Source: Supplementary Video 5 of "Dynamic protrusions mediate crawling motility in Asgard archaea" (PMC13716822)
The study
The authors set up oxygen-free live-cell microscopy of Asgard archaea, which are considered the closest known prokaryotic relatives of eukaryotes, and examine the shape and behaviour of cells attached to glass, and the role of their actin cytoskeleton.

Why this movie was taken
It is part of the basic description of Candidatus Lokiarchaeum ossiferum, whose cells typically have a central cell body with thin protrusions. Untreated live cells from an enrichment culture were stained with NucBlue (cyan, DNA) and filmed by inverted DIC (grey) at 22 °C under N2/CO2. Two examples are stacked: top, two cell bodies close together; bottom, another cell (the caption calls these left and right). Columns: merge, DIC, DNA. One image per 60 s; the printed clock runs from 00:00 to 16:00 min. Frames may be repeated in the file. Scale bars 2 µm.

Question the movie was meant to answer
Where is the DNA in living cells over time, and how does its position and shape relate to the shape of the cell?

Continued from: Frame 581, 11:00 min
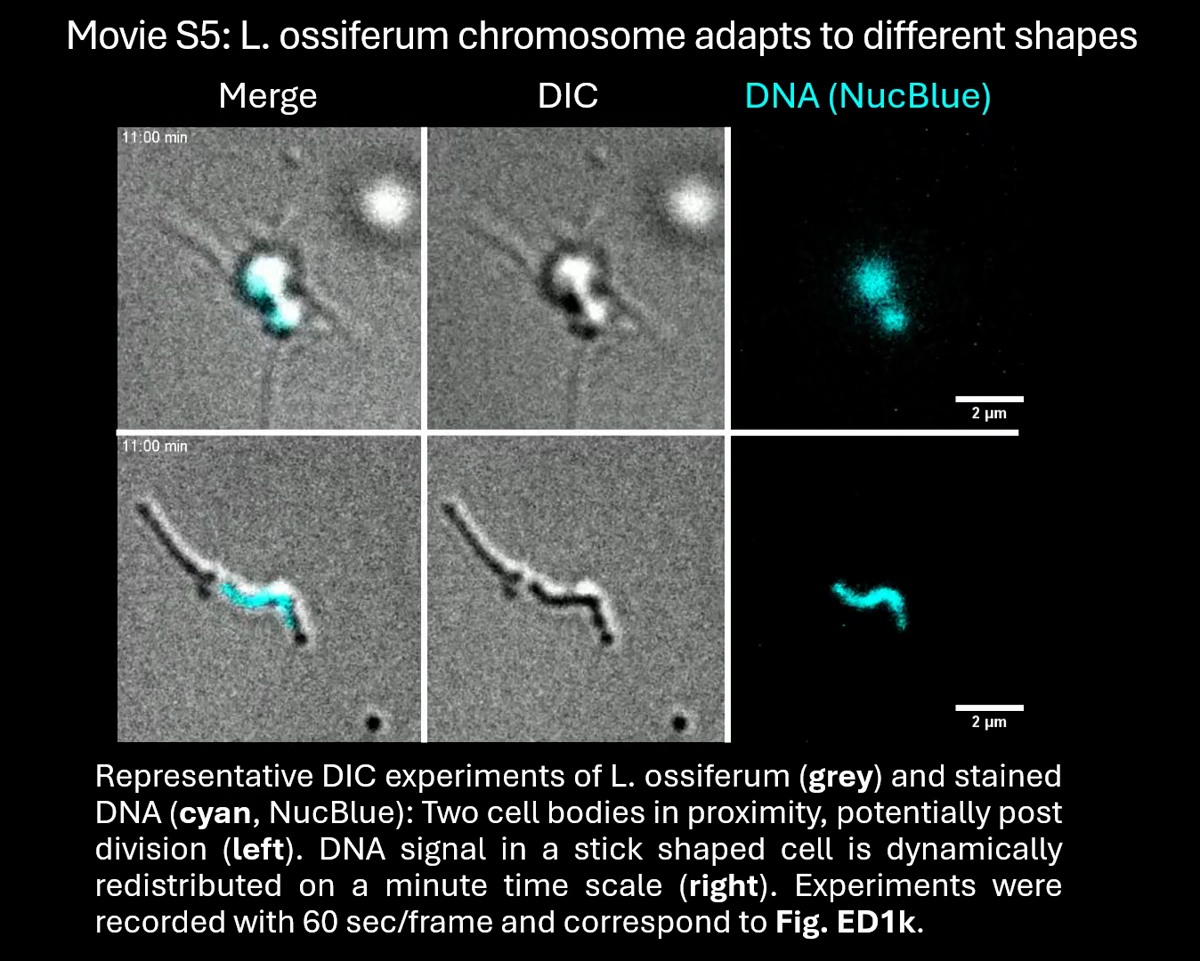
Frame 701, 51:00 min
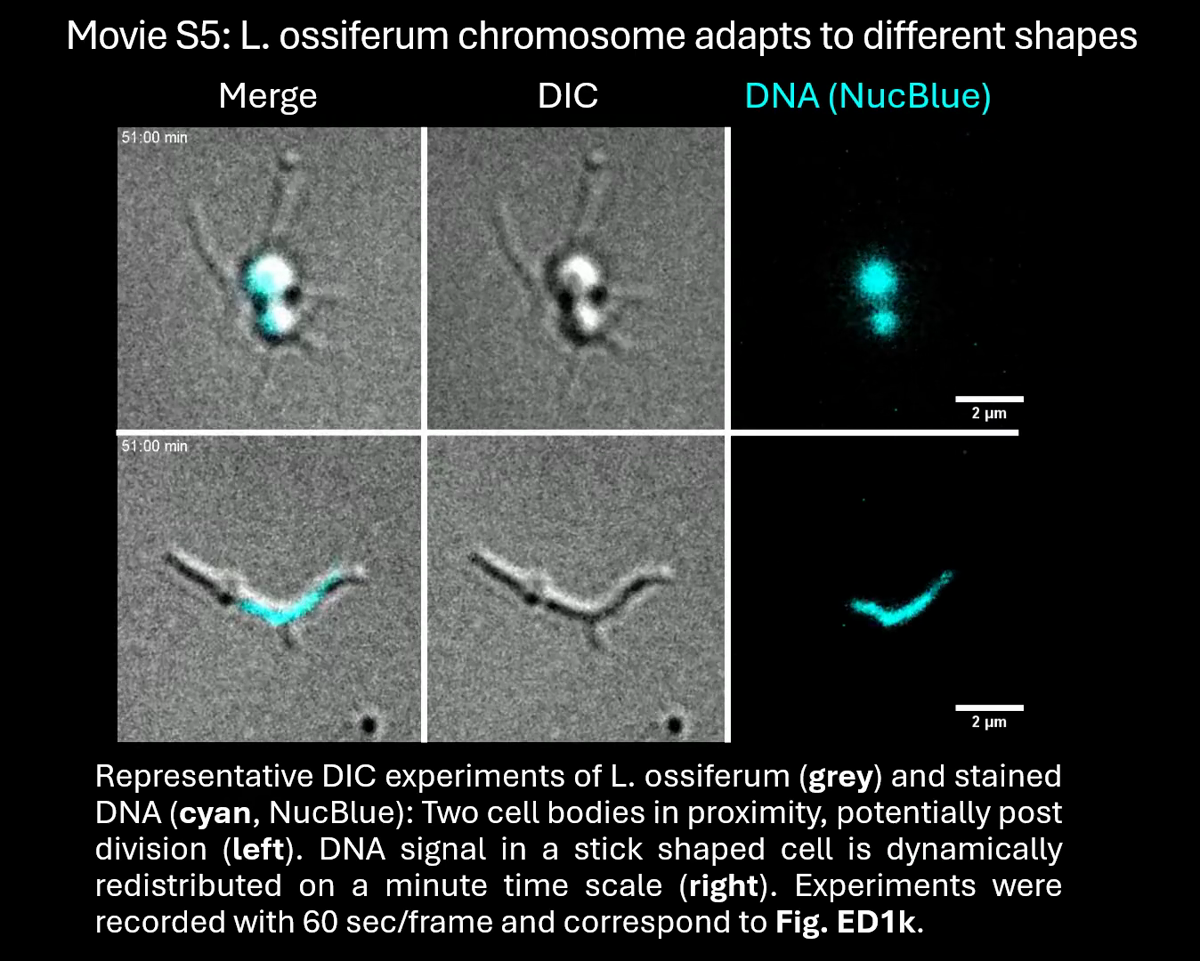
The stick-shaped cell builds a new arm at its far end, and the chromosome stretches from a compact rod into a smooth arc that keeps its form for half an hour. The segment first straightens, and the DNA shortens from about 3 to roughly 2 µm by 16 min. At 16 min a thin, DNA-free arm more than 2 µm long appears beside the old knob-like tip. At 17 min the opposite arm has shortened from about 3 to 2 µm, so cytoplasm may have shifted toward the new arm. By 18 min the old tip, fixed for about two hours, is gone, probably detached and drawn in. The segment has swung into line with the new arm and the DNA tapers to a stop at an apparent neck, about 3 µm long. By 24 min it measures about 3.5 µm. Space again comes first and DNA second. Afterwards the distal tip curls, forks and straightens with little effect on the chromosome.

The junction and the DNA's near end have both moved about 0.8 µm, keeping their spacing near 0.6 µm. This revives an anchor or block at the junction, within the cell and not fixed to the glass. At 51 min a short, DNA-free side protrusion appears where the segment and its DNA kink, perhaps bent by a shared local force.

The paired bodies turn about 15–20° together, their DNA centres still about 1.25 µm apart. Their DNA blurs at 24 and 37 min but sharpens again each time. At 45 min the stick's DNA blurs while theirs is sharpest, supporting defocus.

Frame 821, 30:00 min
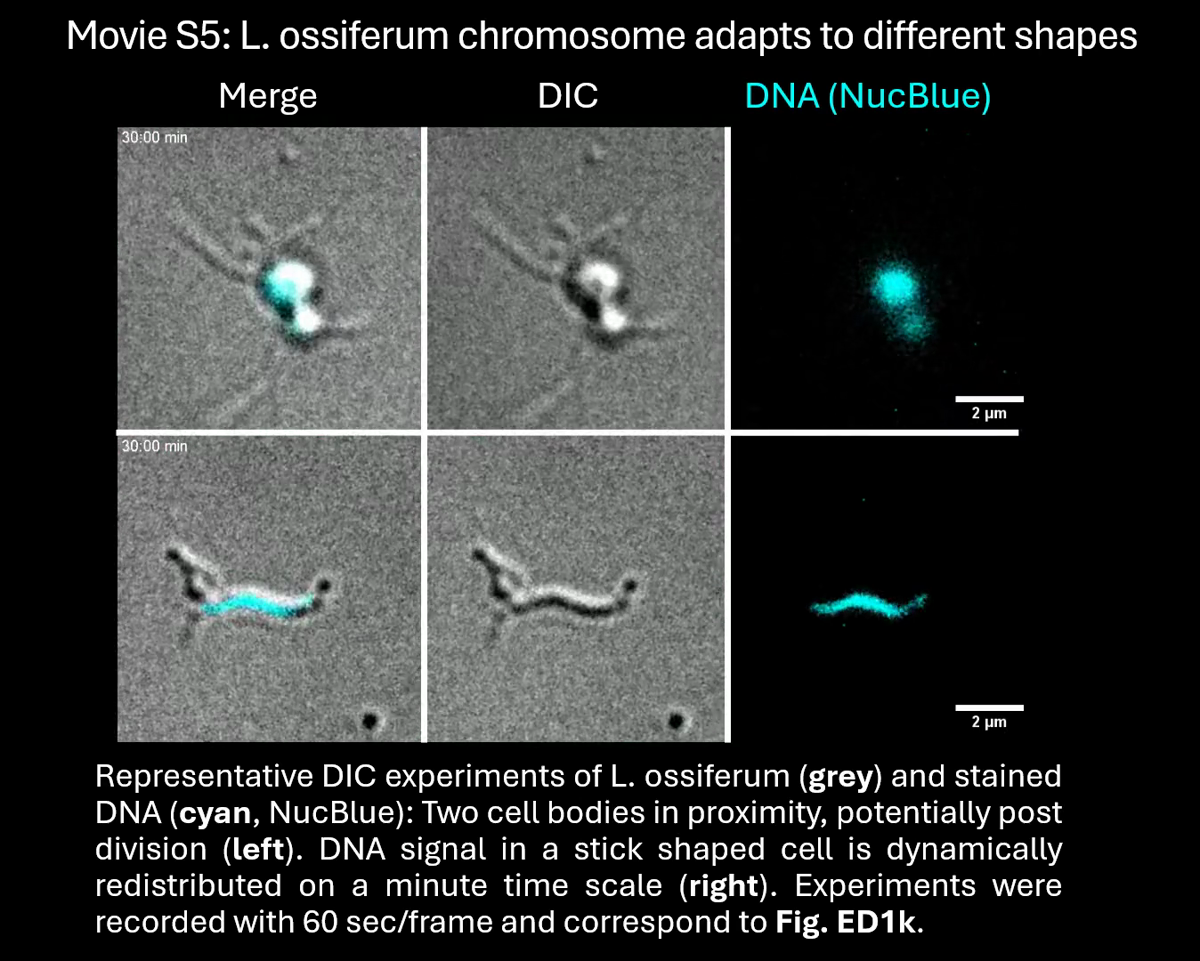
The stick-shaped cell carries its chromosome as a unit, with little stretching, and is displaced late in this interval when a protrusion forms at its junction. The DNA-free arm's tip stays in place throughout, so it is probably attached to the glass. By 57 min the DNA has shifted about 0.5 µm toward that arm, then stays within a few tenths of a micrometre until 27 min. At 26 min a slender, DNA-free protrusion appears at the junction. It is about 2 µm long at 27 min and then swings. From 28 to 30 min the junction and the DNA's near end move together by about 0.7 µm, toward the protrusion's side, and by 30 min the protrusion is short and faint. It may have gripped the glass and pulled the cell, since it came first; shortening of the attached arm, or tilting, could also contribute.

The DNA goes from a V to a wave but remains about 3.5 µm along its curve, its near end still about 0.6 µm from the junction, which again supports a block or anchor there. The side protrusion at the kink is gone by 57 min without shortening the chromosome.

The paired bodies turn about 30–35° one way by 00 min and about 45° back between 20 and 30 min, their DNA centres still about 1.25 µm apart. The smaller body's DNA often blurs more than its neighbour's, suggesting the pair tilts.

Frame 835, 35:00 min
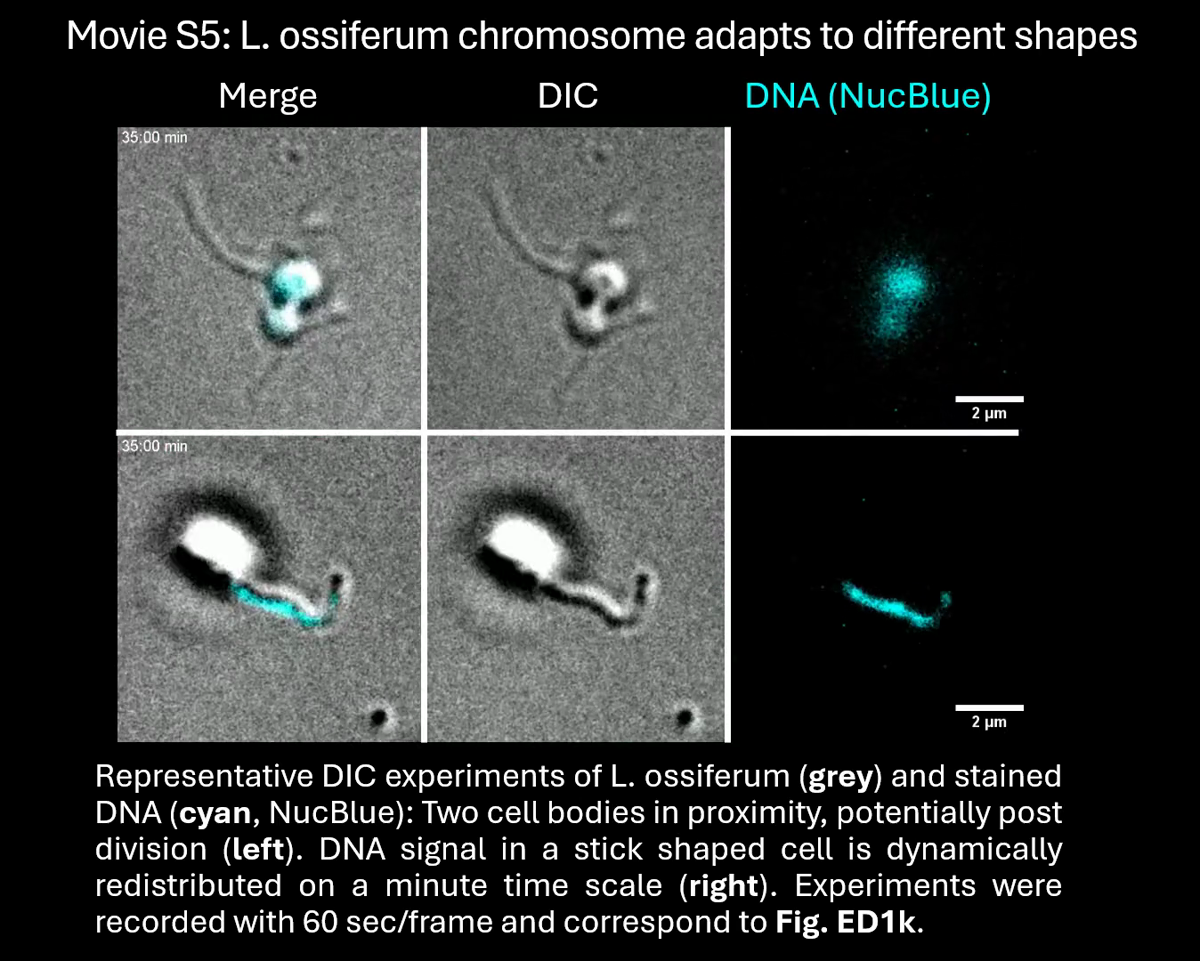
The stick-shaped cell swings back on its DNA-free arm, and the chromosome returns with the segment that holds it. The junction protrusion is a faint stub at 31 min and gone by 32 min. Over the same two minutes the junction and the DNA's near end move back about 0.7 µm, to almost exactly where they lay at 27 min before that protrusion took hold, and the arm lies in line with the segment again. The arm's tip barely moves, supporting attachment there. The cell may have been released elastically from the protrusion's pull. A large object without detectable NucBlue signal passes at the same time, so a push is also possible; at 35 min it covers the arm. The segment's far end curls into a hook.

By 35 min the DNA follows the hook as a straight rod, a faint gap at the bend and a small spot beyond. Its total path remains roughly 3.5 µm, so this is bending and transport, not contraction. The gap is probably dim or defocused DNA rather than a break.

The paired bodies turn about 45° together, their blurred DNA masses still about 1.2 µm apart, again favouring attachment over separation.

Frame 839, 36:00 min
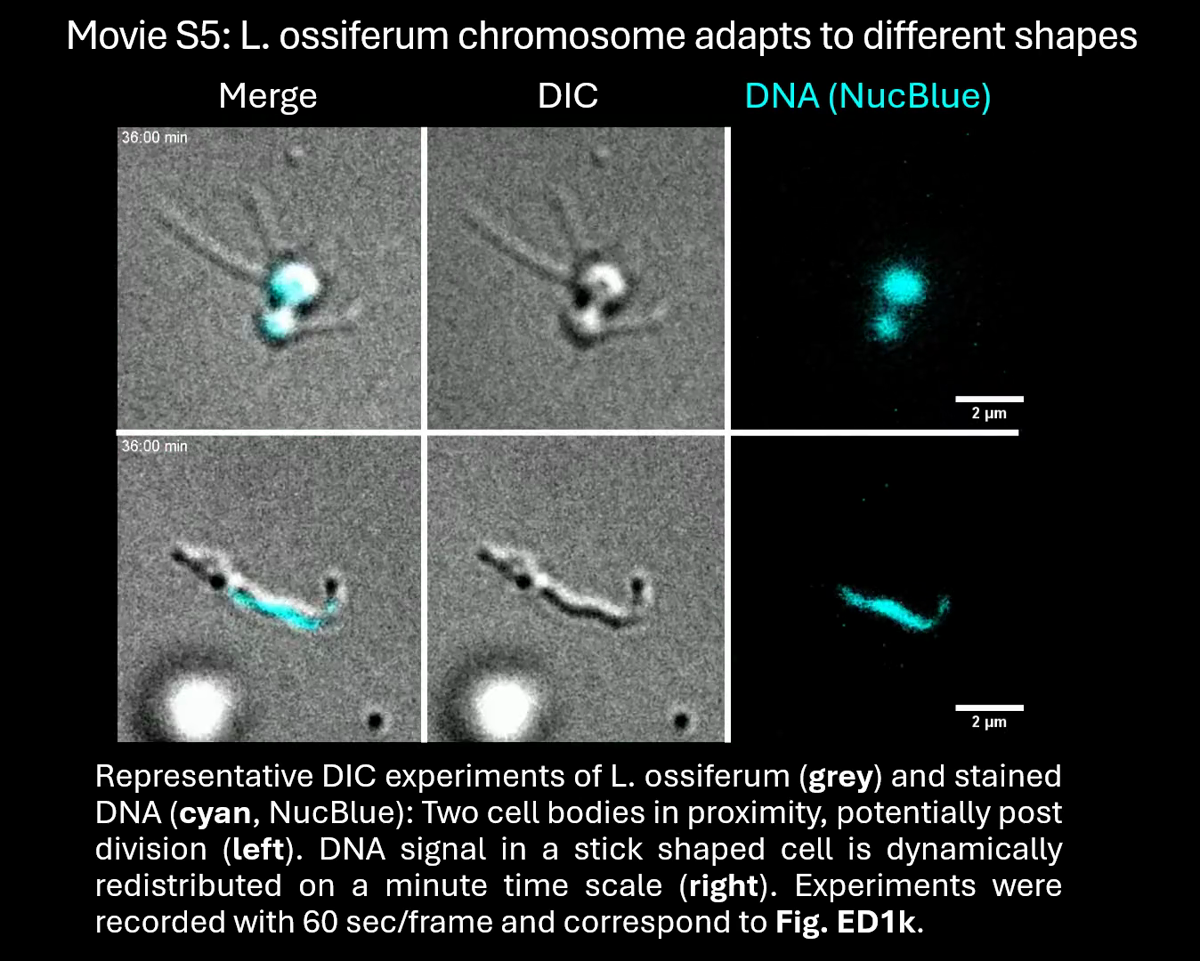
The chromosome of the stick-shaped cell is continuous around the hook: a faint DNA tail now bridges the gap seen at 35 min, confirming that the gap was dim or defocused DNA and not a break. Its path is still about 3.5 µm, and it has shifted little more than the background drift. The large object has moved several micrometres away, yet the cell has not sprung back, so continued contact is not needed to hold the new position.

The DNA-free arm, uncovered again, still lies in line with the segment and its tip remains about 1.9 µm from the DNA, supporting transport of the chromosome with the cell. A knob-like spot marks the junction, and the DNA stops just short of it. This could be a swelling, a steep kink or an adhering particle, so it hints at a block there without proving one.

The paired bodies' DNA resolves again into two masses, 1.3 µm apart, so the blur at 35 min was defocus. The larger body's long protrusion straightens and a second appears beside it, either newly extended or swung into focus, without reshaping the DNA.

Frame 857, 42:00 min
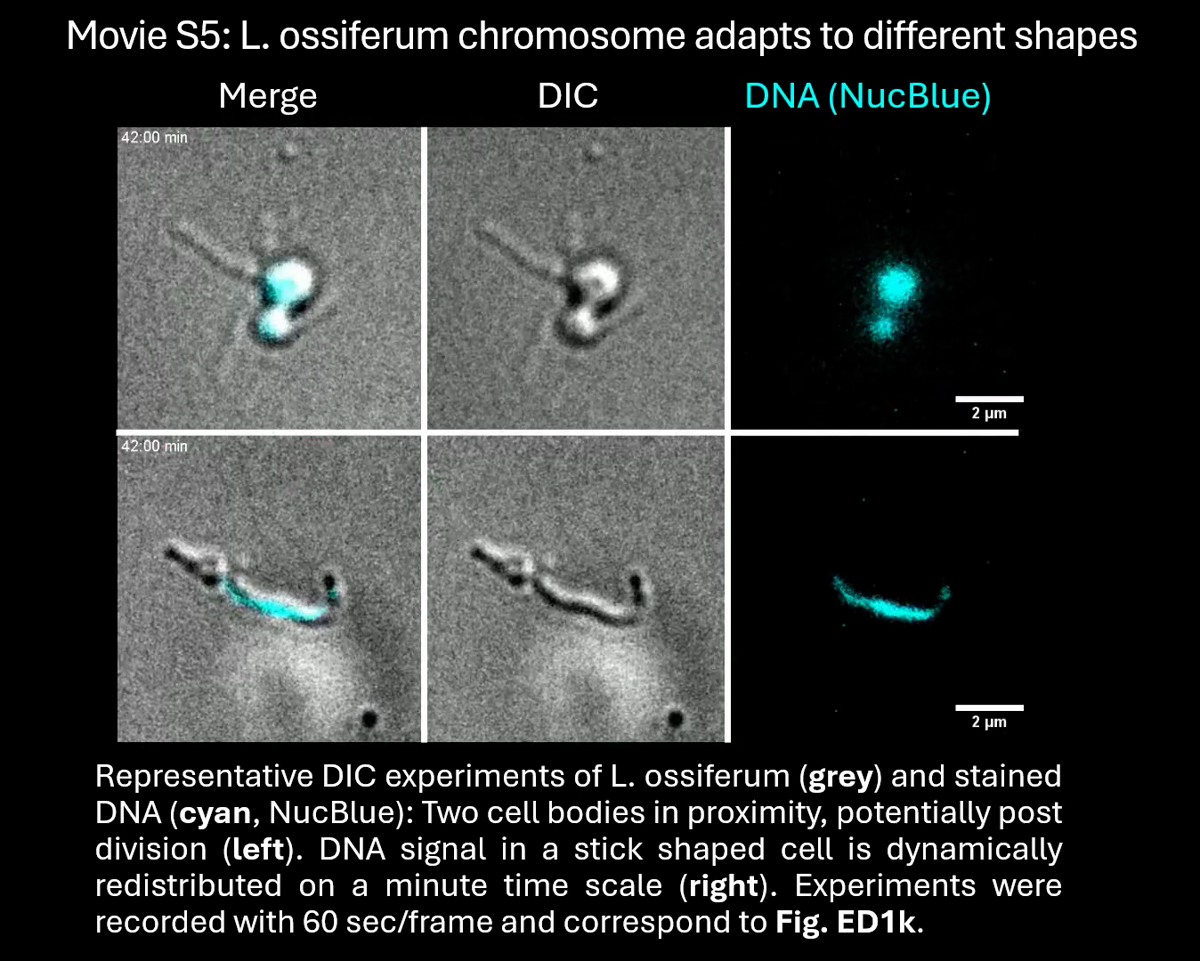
The stick-shaped cell holds its position and form for six minutes, and its chromosome stays along the same segment with a path of about 3.5 µm. The DNA in the hook almost disappears at 41 min, then returns as a spot beyond a gap at 42 min while the hook remains, so dim or defocused DNA is again likelier than retraction. The junction knob stays with the cell through 41 min, which makes a passing particle less likely. The DNA's near end now curves up close to it but does not enter the DNA-free arm, still consistent with a block. Short projections come and go near the junction, as at 37 min, without detectable DNA. A large defocused object lies beside the cell at 42 min without an evident shift, so proximity alone does not move it.

The paired bodies keep their DNA centres 1.3 µm apart, with blur at 41 min clearing by 42. Meanwhile, the larger body's protrusions swing and fade, the smaller body's side protrusion dwindles, and a faint one appears on its far side; this turnover, or movement through focus, leaves both DNA masses round.

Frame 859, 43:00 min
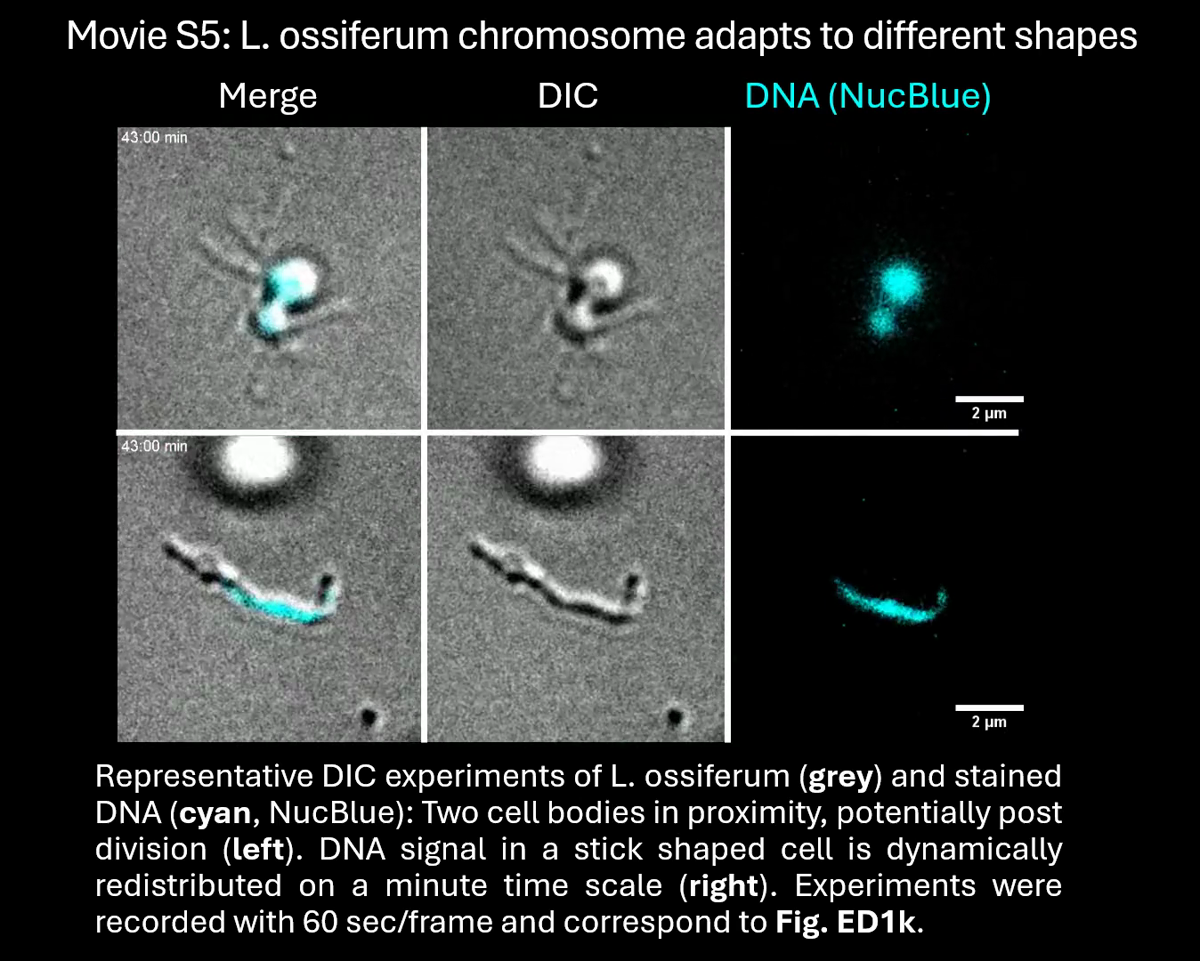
The stick-shaped cell smooths the contour at its junction within a minute, yet its chromosome still does not enter the DNA-free arm. At 42 min the arm and segment met at a step with a short projection. By 43 min their outline runs almost straight through, leaving only a small ring-like spot, while the DNA's near end has not moved measurably. A steep kink therefore seems unnecessary for keeping DNA out, at least for this minute; an internal block or anchor remains possible.

DNA again reaches around the hook as a faint tail, so the gap at 42 min was dim or defocused DNA. A large object without NucBlue signal comes within about 1 µm of the arm without shifting the cell.

The larger paired body now shows several faint, fanned protrusions instead of one dominant long one, and the smaller body's side protrusion looks longer. Such rapid change could be growth or swinging into focus. Neither carries detectable DNA, and the two masses remain about 1.3 µm apart.

